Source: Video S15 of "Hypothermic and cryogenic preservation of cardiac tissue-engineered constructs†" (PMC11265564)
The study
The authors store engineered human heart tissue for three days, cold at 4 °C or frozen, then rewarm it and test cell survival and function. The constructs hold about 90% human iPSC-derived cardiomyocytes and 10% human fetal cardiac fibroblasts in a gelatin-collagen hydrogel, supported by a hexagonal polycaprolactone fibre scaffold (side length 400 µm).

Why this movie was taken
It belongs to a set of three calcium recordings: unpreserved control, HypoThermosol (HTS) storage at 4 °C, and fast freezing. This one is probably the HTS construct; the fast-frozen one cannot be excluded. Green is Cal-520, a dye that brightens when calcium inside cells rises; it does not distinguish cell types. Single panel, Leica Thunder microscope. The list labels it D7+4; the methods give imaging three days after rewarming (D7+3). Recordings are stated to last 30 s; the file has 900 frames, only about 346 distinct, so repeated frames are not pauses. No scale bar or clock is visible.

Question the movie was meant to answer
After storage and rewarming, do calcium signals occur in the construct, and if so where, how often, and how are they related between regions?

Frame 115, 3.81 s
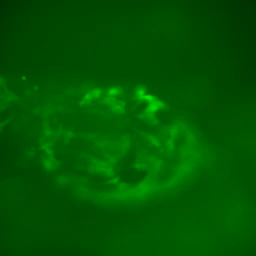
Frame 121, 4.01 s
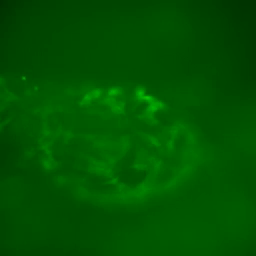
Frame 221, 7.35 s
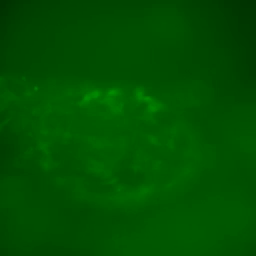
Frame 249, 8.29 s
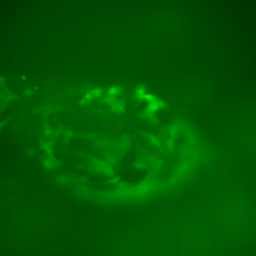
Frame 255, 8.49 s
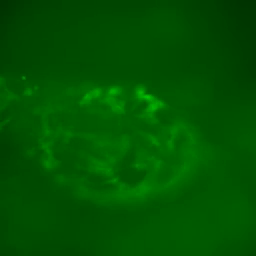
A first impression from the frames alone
Beat intervals look like whole multiples of a hidden cycle of about 1.56 s. From the noted steep rises (2.9, 7.5, 13.75, 16.95, 21.7, 26.35 s), the network intervals are about 4.6, 6.25, 3.2, 4.75 and 4.65 s. These lie close to 3, 4, 2, 3 and 3 times 1.56 s, with beat times within about 0.1 s of that grid. The same 1.5-1.65 s is the delay of the far-edge group's lone firing, which falls within about 0.15 s of the grid after every beat. The notes read this as a 4.7 s rhythm with one late beat; the two descriptions are largely the same arithmetic, so the real surprise is that 4.7/3, the lateness of beat 3 and the after-firing delay all agree. Inference: a faster concealed oscillator, in or beyond the field, may drive the tissue with exit block, so that only every second, third or fourth cycle captures the network. Against this, the far-edge group shows no firing on some grid points, so those cycles would have to be blocked or subthreshold there too.

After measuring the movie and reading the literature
Two competing starters, not one hidden clock
In one recording of a human heart tissue patch, probably cold-stored, six uneven beats look like multiples of a hidden 1.56-second cycle, but in four of them the main network rises before a small left-edge group, and in the two off-rhythm beats that group rises first.

This construct, probably stored cold, beats six times in 30 s at intervals of about 4.5, 6.25, 3.2, 4.75 and 4.5 s. The first reader saw 3, 4, 2, 3 and 3 cycles of a hidden 1.56 s clock. The arithmetic holds: the best grid is 1.563 s with residuals near 0.08 s, about one distinct frame. It also matches the delay, 1.46-1.63 s, at which a small left-edge group fires alone after 6 of 6 beats.

How surprising is this? With the period free, a 4.6 s rhythm with one late beat scores as well in 10-30% of simulations. With the period fixed at the echo delay, the match is rarer under every model tried, including the one I prefer (p 0.0003-0.03). These tests are post hoc on five intervals.

Where each beat starts is more telling. On 4 of 6 beats the network rises before the edge group, by 0.04-0.12 s, with the lower right first. On the other two, beats 3 and 4, the edge leads by 0.12-0.17 s. The sign holds over all patches and thresholds tried, though these are not independent. Inside the network, left-first order appears on only one of the two edge-led beats; the other is a tie. Leads are one to three distinct frames. Edge pixels were being rewritten in three of the four frames where the network rose first, which argues against stale blocks, but codec timing error is not fully excluded. These two beats are also the ones that break the 4.5 s rhythm, a 1-in-15 coincidence.

One part of the reader's idea survives. Between 13.5 and 18.4 s the edge fires four times and the network follows the first and third. So 1 of 5 intervals is seen to be two cycles of a faster focus with one uncaptured firing. The focus is visible rather than hidden, and leads 2 of 6 beats.

At five unfilled grid times neither the network nor the edge rises; the network changes by -0.3% of a beat. Calcium cannot show subthreshold voltage, so an out-of-field clock remains possible. Why captures fail and what causes the echo are untested.

The control movie is regular at about 2.1 s and the presumed fast-frozen movie has no network. With one field of one construct, nothing can be attributed to storage.

The paper reports rates, transient shape and clustered beating, but no intervals or activation order in what I read and viewed. Switching initiation sites with irregular intervals are known in rat monolayers, and partial capture by small sources is known. This is best read as a new case of competing foci; a longer, faster voltage recording with a wider field would decide.

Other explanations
1. One hidden 1.56 s oscillator with variable exit block, possibly out of field (about 15%). For: grid rms 0.07-0.08 s, agreement with the echo delay, fixed-period p 0.0003-0.03. Against: it must reach the field by different routes on 4 and 2 beats; 0 of 5 tested unfilled grid times shows a network or edge rise; the edge is less tightly on the grid (R 0.85-0.90) than the network (R 0.94-0.97). Calcium would miss subthreshold voltage, so not excluded.
2. One 4.6 s rhythm with one late beat and no second origin (about 12%). For: reaches the observed grid score in 10-30% of simulations with free period. Against: edge leads on 2 of 6 beats, just the odd ones.
3. An in-field left-edge clock leading all beats: contradicted, since the network rises first on 4 of 6.
4. Timing artefact of repeated frames and codec blocks (about 8%). For: leads are one to three distinct frames, beat 5 only 0.04 s; edge blocks were hardly rewritten in frame 223 and network blocks hardly in 407 and 503. Against: sign changes between beats, all patches agree, and edge blocks were rewritten in 89, 651 and 787. It cannot explain the echoes.
5. Spot cells or lower-left group as the clock: not phase-locked to the grid (R 0.13, 0.20, 0.27; p 0.79, 0.65, 0.38). One spot cell does rise about 0.4 s before both edge-led beats (13.1 and 16.2 s), but 9 of its 11 firings have no such sequel; not tested further.

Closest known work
Nearest: PMC4452796 (opened by passages): neonatal rat monolayers, 30 s calcium recordings, activation sites taking turns (mean 2.8 on PDMS), one example with three sites and intervals of 3.55+/-1.44 s, and pauses between bursts. Same: switching initiation site with irregular intervals. Differs: rat 2D culture; in the passages read, no fixed-delay local second firing and no 2:1 capture. What is left as new: that echo and one 2:1 stretch, in one field of a human 3D construct.
PMC6864514 (opened by passages): pacemaker spheroids drive only a fraction of beats in neighbouring myocardium. Same: small source with partial capture. Differs: engineered source, no interval multiples seen.
PMC12666964 (abstract only): clinical parasystole with entrance block. Differs: here the edge fires with 6 of 6 network beats.
PMC12905712 (abstract only): sinoatrial exit block with grouped beating in a patient.
Bub 1998, 'Bursting calcium rotors' (reference) was not opened. The literature search was limited to nine queries.

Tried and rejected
Averaging at five unfilled grid times: no grouped rise; positive control passed on real beats. The sixth, 1.28 s, failed the quiet-window criterion and was left out. NMF for further groups: the edge group and independent spots. Phase-locking of spots and lower-left group to the grid: none. A network bump near 11.2 s is off-grid and near a lower-left firing at 10.95 s. Whether echoes are timed from the network or from the edge's own firing: SD 0.04-0.065 vs 0.08-0.10 s, near the frame limit, not claimed. My earlier wording that order inside the network reverses on both edge-led beats was withdrawn: 1 of 2, the other a tie.

